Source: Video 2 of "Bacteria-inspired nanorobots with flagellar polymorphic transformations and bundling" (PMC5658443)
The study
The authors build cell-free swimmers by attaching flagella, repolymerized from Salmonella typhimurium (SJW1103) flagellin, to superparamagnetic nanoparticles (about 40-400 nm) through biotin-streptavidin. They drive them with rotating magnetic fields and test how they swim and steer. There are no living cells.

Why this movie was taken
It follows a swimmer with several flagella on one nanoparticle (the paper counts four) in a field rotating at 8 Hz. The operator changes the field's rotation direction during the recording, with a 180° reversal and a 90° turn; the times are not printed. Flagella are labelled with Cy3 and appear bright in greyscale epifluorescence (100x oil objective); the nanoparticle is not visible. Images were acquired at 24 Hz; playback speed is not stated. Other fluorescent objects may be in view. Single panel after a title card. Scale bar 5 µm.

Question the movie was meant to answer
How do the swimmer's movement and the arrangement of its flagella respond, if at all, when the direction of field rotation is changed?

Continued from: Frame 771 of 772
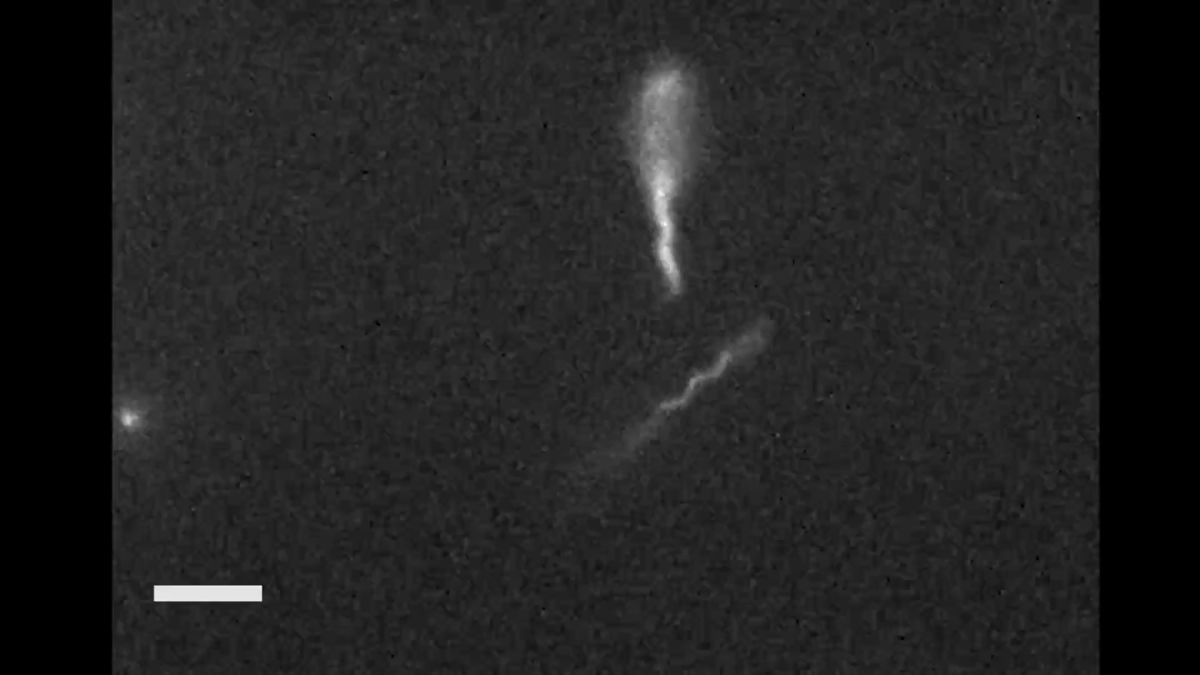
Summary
The swimmer has no motors of its own. The rotating field should twist the nanoparticle, and the attached flagellar helices turn that twist into thrust through viscous drag. Frames 1–89 show only the title card. From about frame 99 the flagella form a chain about 23 µm long, with filaments probably extending both ways from the unseen particle; the authors' legend likewise describes tufts on opposing sides. It swims forward to about frame 270, loosening near its rear after about frame 140. It then backs up (about 272–380), goes forward again (about 380–522), and backs up once more (about 522–635), always without a U-turn and at about 0.1 µm per frame. Its filaments vary between a compact strand and a fan about 5 µm wide, though tilt and focus contribute. At frame 637 the chain kinks at its middle; by 641 it has collapsed to about 10 µm, and by about 653 it has swung through roughly 90°. It then swims along the new axis to frame 771 as a shorter, brighter column about 11 µm long, passing a free filament about 12 to 13 µm long.

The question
The movie answers this partly. Reversing the rotation most likely reverses thrust along the same axis (near frames 272, 380 and 522), since neighbouring objects were not carried along. The filaments reshape during these runs but show no consistent bundling or swapping of ends: forward swimming occurs with a fanned rear (229) and a compact strand (463–485). The roughly 90° turn is clearer. A mid-body kink, an L-shaped bend, a halved length and a lasting new heading appear between 637 and 705. The total Cy3 signal does not halve with the length, so the two tufts most likely folded together, which agrees with the authors' legend that the 90° change makes the flagella form a bundle. Field changes are not marked, I saw three reversals where the background describes one, and display scaling and defocus limit the fluorescence comparison.

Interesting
First, the final column is roughly five times as bright per unit length as the single free filament beside it, close to what four flagella lying together would give. That filament is probably not a lost part of the swimmer: it seems to be a bystander that stood end-on beside the swimmer before the turn. Confidence is moderate, because the swimmer hid it for a few frames. Two-colour flagella and calibrated fluorescence before and after turns would test this.

Second, the swimmer keeps a similar pace whether its filaments look compact or fanned, and at first after folding too. Tight bundling may not be needed for thrust at 8 Hz. Confidence is low, given tilt and uncertain frame timing. High-speed three-dimensional imaging of speed, rotation and filament spread would test it.

Third, filaments seem to extend both ways, yet the swimmer advances well. Helices of the same handedness, turned together, push the same way wherever their free ends point, unlike bacterial motors at opposite poles, which oppose each other when all turn the same way as seen from outside the cell. Confidence is moderate. Labelling the particle and comparing one-sided with two-sided swimmers would test this.

